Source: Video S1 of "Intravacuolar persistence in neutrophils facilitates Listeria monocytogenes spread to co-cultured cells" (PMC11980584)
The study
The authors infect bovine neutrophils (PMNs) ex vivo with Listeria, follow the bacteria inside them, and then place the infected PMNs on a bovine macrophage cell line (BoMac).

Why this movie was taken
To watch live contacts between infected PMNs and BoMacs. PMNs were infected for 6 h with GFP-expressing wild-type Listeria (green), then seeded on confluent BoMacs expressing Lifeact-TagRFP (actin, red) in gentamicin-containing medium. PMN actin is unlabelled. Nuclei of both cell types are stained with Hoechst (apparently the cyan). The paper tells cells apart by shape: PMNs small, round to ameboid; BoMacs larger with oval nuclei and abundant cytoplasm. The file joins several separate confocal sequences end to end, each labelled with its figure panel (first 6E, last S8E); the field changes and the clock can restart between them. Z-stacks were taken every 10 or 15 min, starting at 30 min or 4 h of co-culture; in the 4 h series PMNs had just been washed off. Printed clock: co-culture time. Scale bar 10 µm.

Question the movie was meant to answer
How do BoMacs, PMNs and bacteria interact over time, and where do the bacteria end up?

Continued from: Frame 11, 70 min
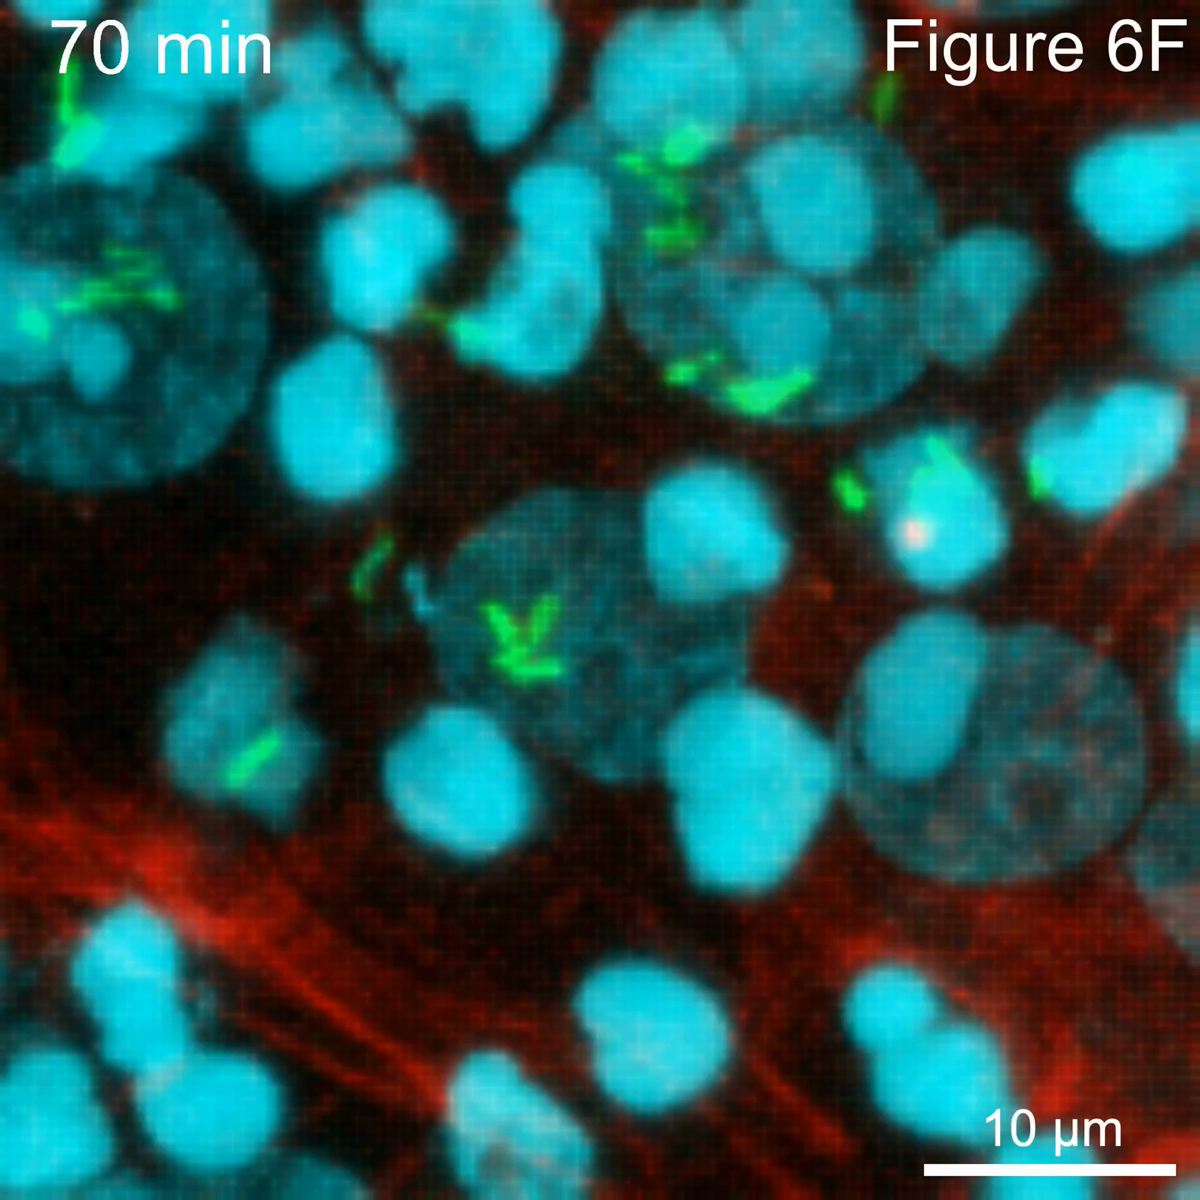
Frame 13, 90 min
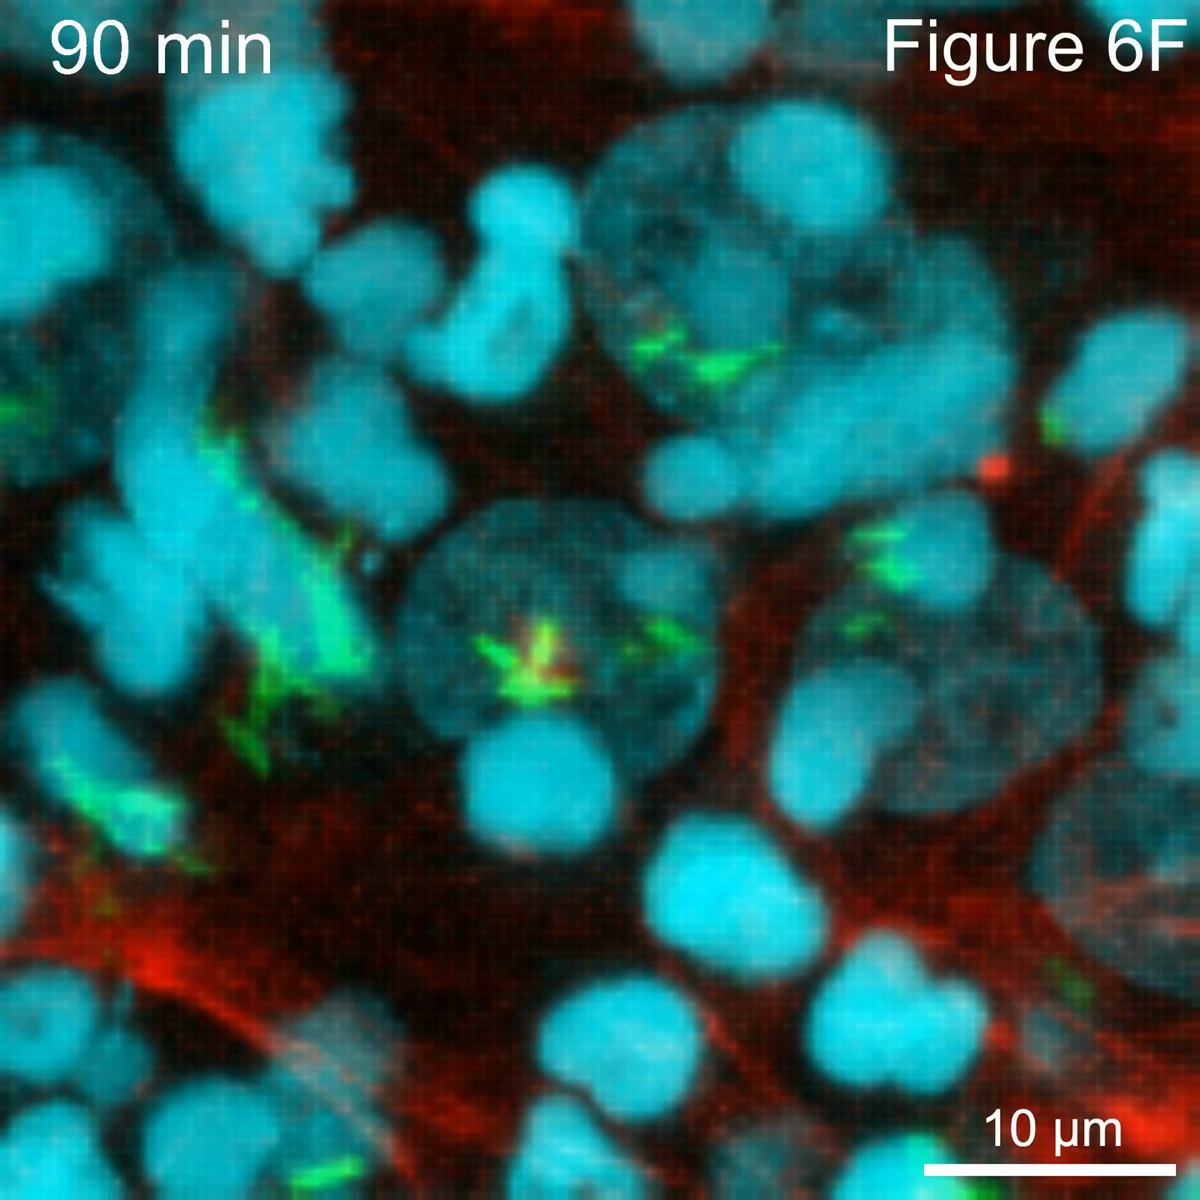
A macrophage is probably assembling actin around internalised Listeria again. The rods over the central BoMac nucleus kept their V-and-bar arrangement from 70 to 80 min without a Lifeact coat. By 90 min, Lifeact wraps one arm and the adjoining end of the group, while the opposite arm has little. This selective recruitment could be ActA working on bacteria newly exposed to cytosol, but actin flashing on a phagosome remains possible, and the earlier burst makes that alternative stronger. No tail has formed, and the nearly fixed arrangement argues against actin-driven movement so far.

Between 80 and 90 min, heavily infected PMNs entered beside this macrophage, one with a stretched nucleus lined by Listeria, as expected of a migrating cell. More rods also appeared over the same BoMac nucleus, near a pale PMN-like nucleus. Delivery explains this rise better than growth within 10 min.

The Hoechst-stained pieces looked like a paired rod at 80 min, favouring GFP-negative, possibly dead Listeria over nuclear debris; only a speck remains.

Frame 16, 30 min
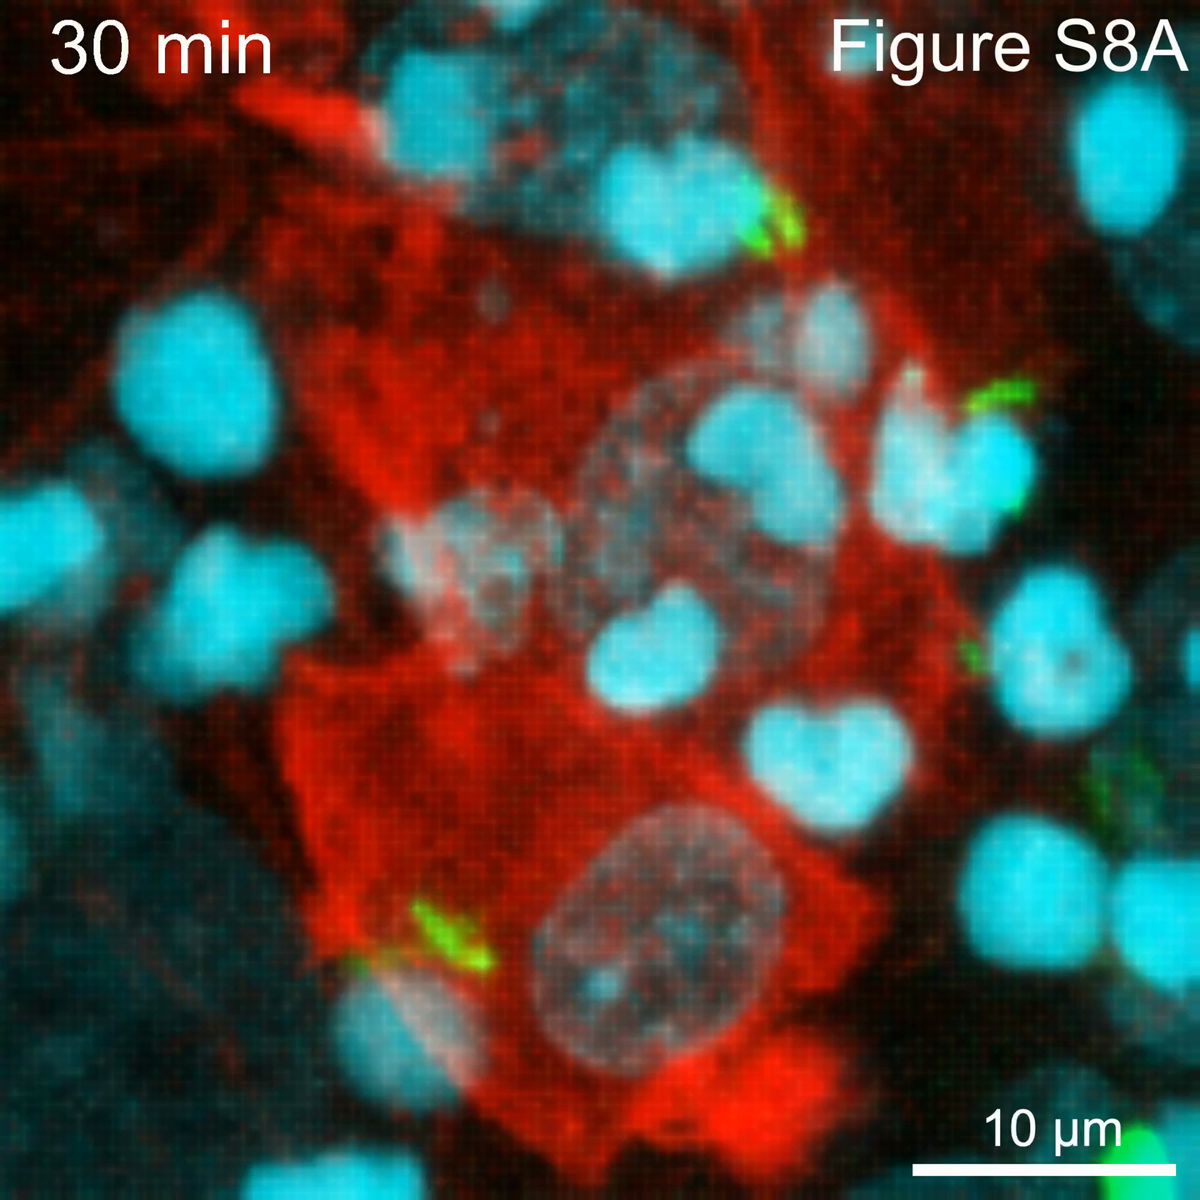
The macrophage's actin response to the Listeria over the central nucleus changed shape and then faded. By 100 min, Lifeact had left the arm and formed a streak 3 to 4 µm long from one end of the bar, with fainter actin beyond it. This is the nearest thing so far to an ActA comet tail, and it would mean at least one bacterium had reached the cytosol. Actin shed sideways from a phagosome could look the same in one frame. By 110 min the streak was gone. Two arms kept their V and their GFP, having moved about 2 µm across the nucleus, while the bar had left or swung into line with one arm. Brief ActA activity and actin flashing on a phagosome both fit, and 10 min gaps cannot separate them. In other work from infected BoMac cultures, Listeria numbers rise as in Caco-2 cells, so escape is plausible in this cell line (PMC12170700). The stretched, infected PMN had left by 100 min. The Hoechst-stained pair reappeared, so the earlier speck was probably a focal change rather than loss.

The movie now restarts in another field at 30 min, where stronger Lifeact probably reflects higher reporter expression. PMN nuclei overlie this BoMac area, and a pale, mottled one among its actin may belong to an engulfed, dying PMN. Rods overlap BoMac actin near another pale nucleus, but no distinct coat or tail shows cytosolic entry.

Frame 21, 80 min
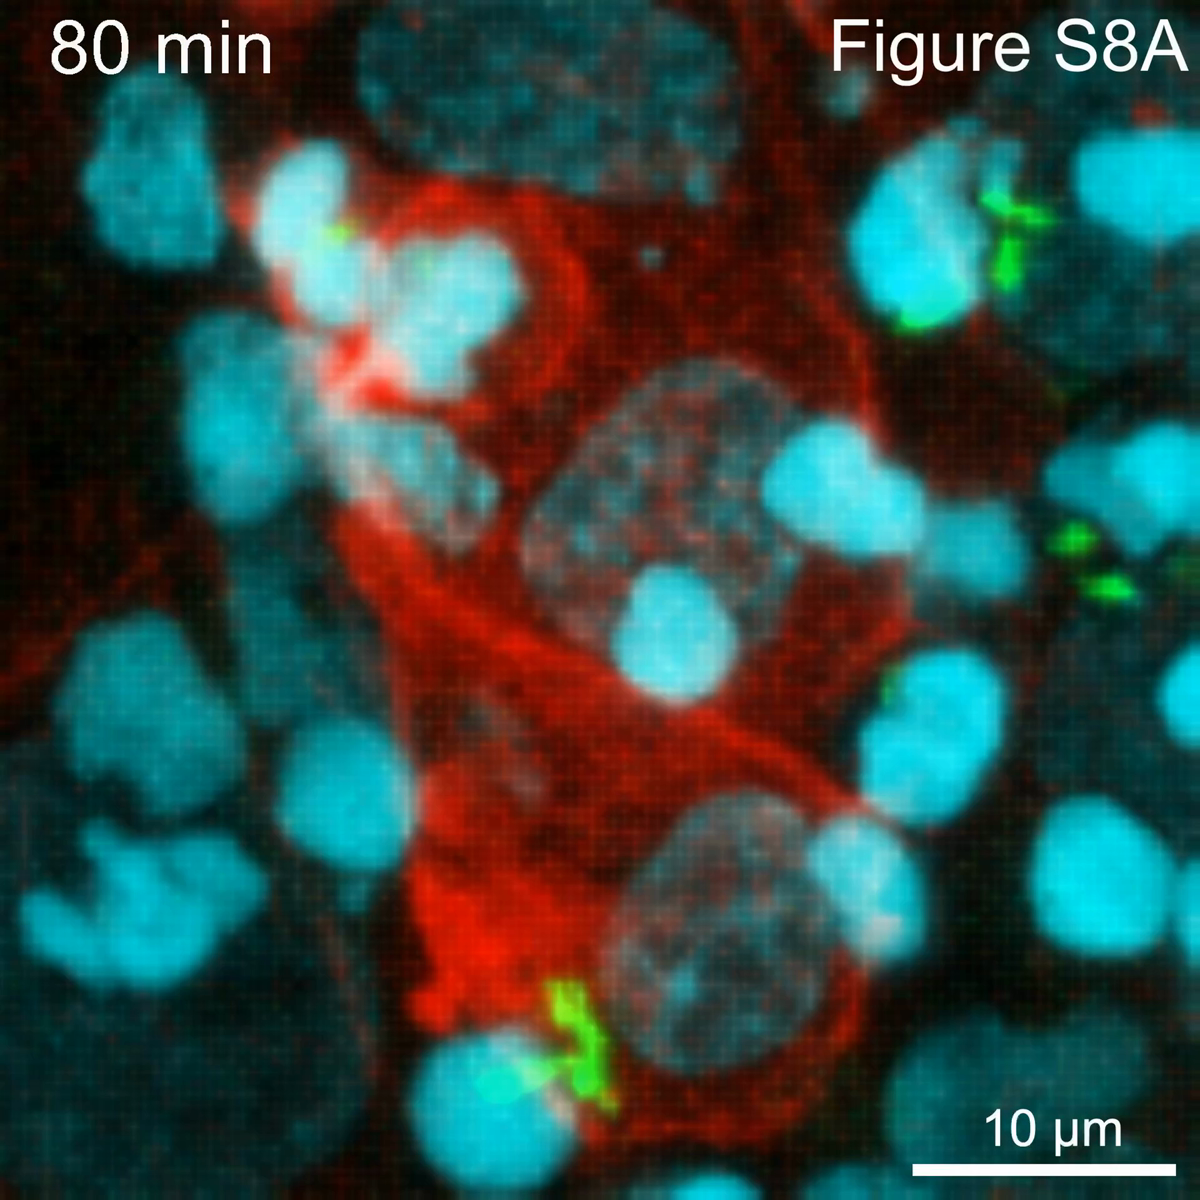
A macrophage is probably engulfing an infected neutrophil, following contact by only about 10 to 20 min. A PMN carrying a rod was beside the BoMac's edge by 60 min, with Lifeact concentrated where they met. By 80 min BoMac actin curves around a PMN nucleus there and threads between it and a neighbouring nucleus bearing a GFP spot, as expected of a phagocytic cup. The two nuclei could be one PMN's lobes or two cells, and closure is unproven.

Farther along the same edge, the clump of Listeria stays against a rounded PMN nucleus throughout, so they probably share that host. At 70 min BoMac actin covered much of this nucleus and overlapped the rods. By 80 min it had drawn back from the nucleus, while the rods stayed against it on the side facing the BoMac nucleus, so this may be a second uptake attempt that had not closed.

Two compact PMN nuclei stay with the central BoMac nucleus, and the mottled one persists, suggesting held or engulfed cells. Other infected PMNs moved away, so contact does not always lead to capture. No tails indicate cytosolic escape.

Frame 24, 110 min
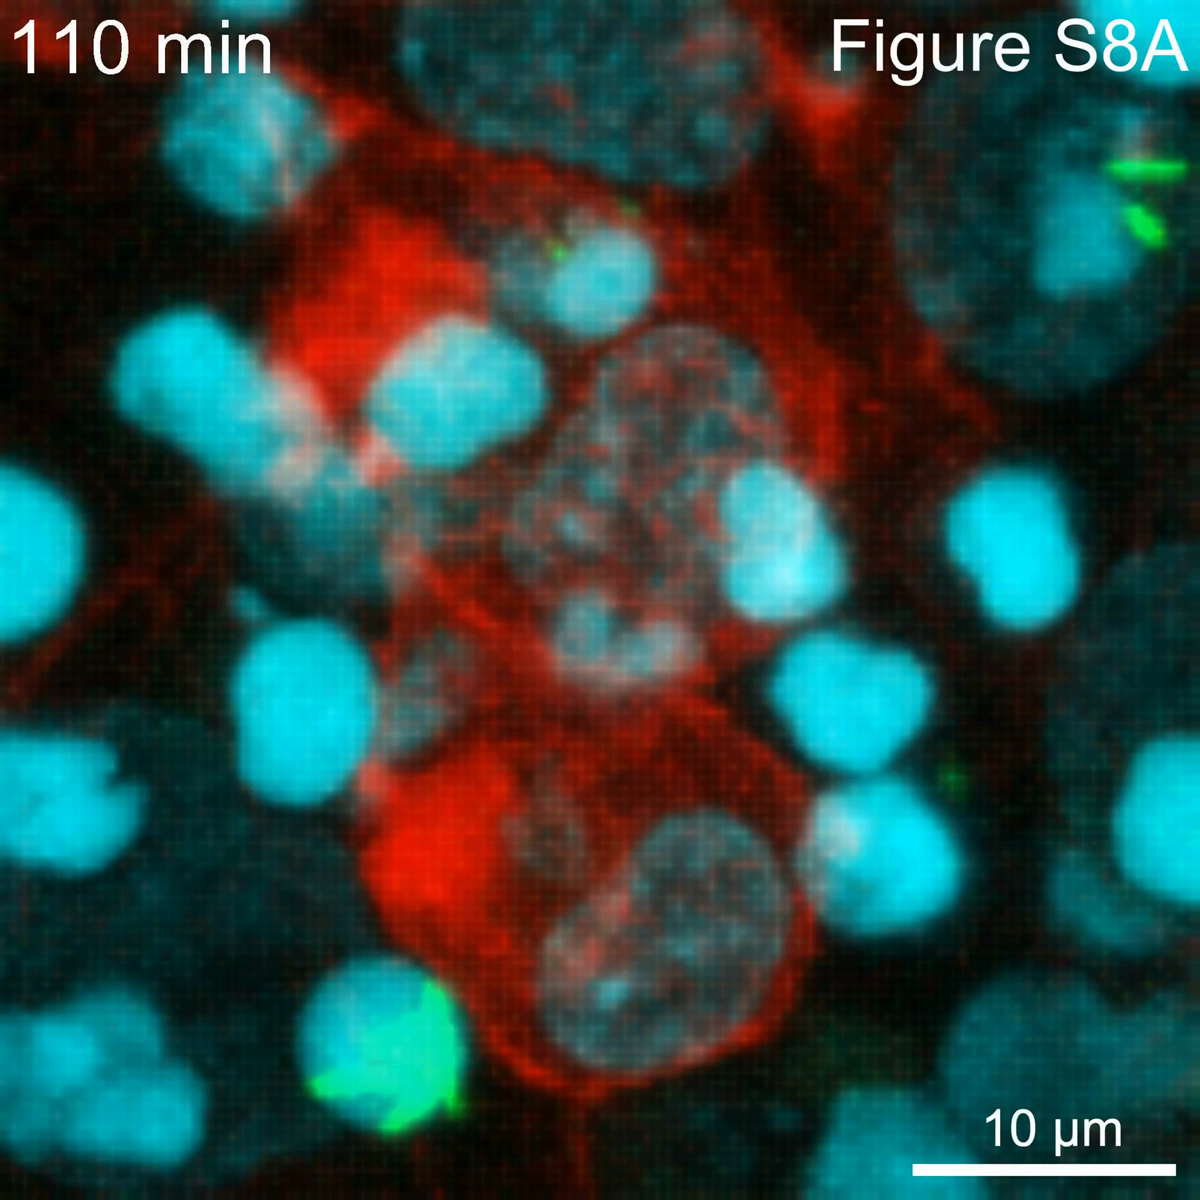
The BoMac is drawing one infected neutrophil inward while pulling back from another. The PMN nucleus carrying the GFP spot moved about 6 µm from the macrophage's edge toward its central nucleus by 90 min, then stayed there. One of its two lobes is now much paler, while a little GFP persists. This fits uptake followed by early breakdown, although depth could also dim it. Lifeact bordered the neighbouring PMN nucleus until 100 min, then gathered into a patch behind it, perhaps a cup being dismantled.

At the other end of the cell, Lifeact flanked the heavily infected PMN on two sides at 90 min, then withdrew. By 110 min this PMN and its rods lay about 3 µm farther from the BoMac nucleus but still against the macrophage's edge, so this looks like an uptake attempt that failed, at least for now. The area of GFP on this PMN showed no net rise from 40 min, so no bacterial growth is evident.

One compact PMN nucleus beside the central BoMac nucleus, bright and steady until 100 min, is now a pale pair of joined lobes in the same place. It may be an engulfed cell whose chromatin is being lost, or a PMN nucleus that has slipped out of the imaged depth. Its companion remains intact. No actin tails appear.

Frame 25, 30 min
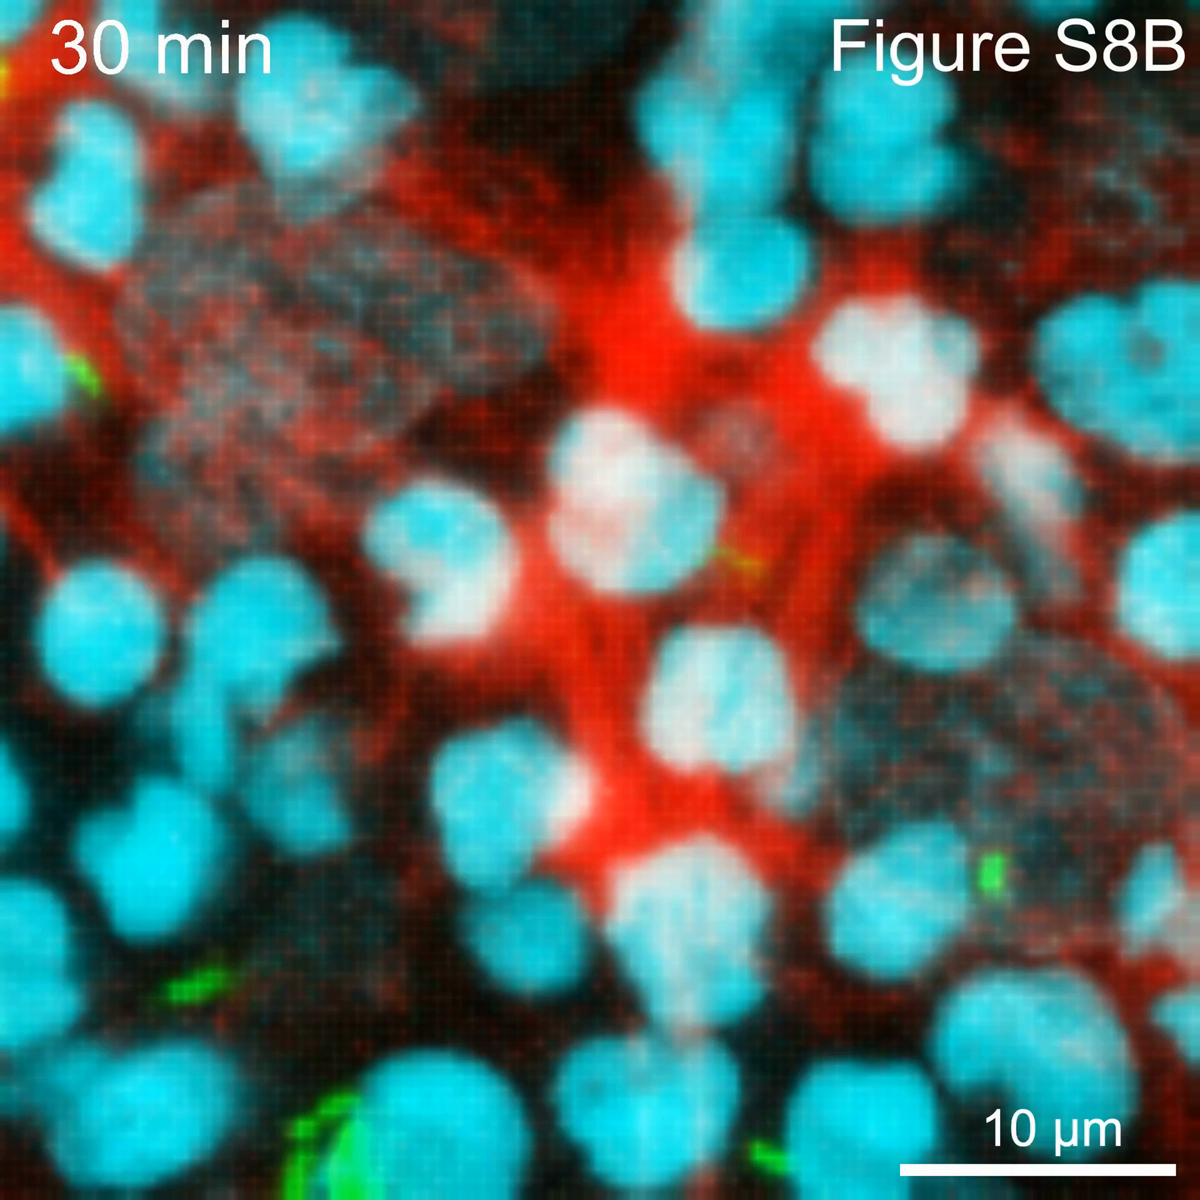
At the start of this new co-culture, macrophages meet a crowd of neutrophils, only a few of which visibly carry Listeria. The sequence has restarted in another field, so nothing here continues the captures or losses seen up to 110 min. Between two large, pale BoMac nuclei, Lifeact-rich cytoplasm surrounds or overlaps several compact PMN nuclei. That could be multiple engulfments or simply PMNs lying on a ruffling macrophage. Most of these nuclei are still bright and intact, but a small, faint Hoechst-stained body amid the actin may be a remnant of a PMN already taken up.

Bacterial load is uneven: a dense clump hugs one PMN nucleus, probably within that cell, while other rods are scattered singly. The dim, thin rod beside a central PMN nucleus overlaps BoMac actin, and a brighter rod overlies the lower-right BoMac nucleus, next to another PMN nucleus. Both are candidates for transfer, though neither has a distinct actin coat or tail, so entry into macrophage cytosol is unsupported.

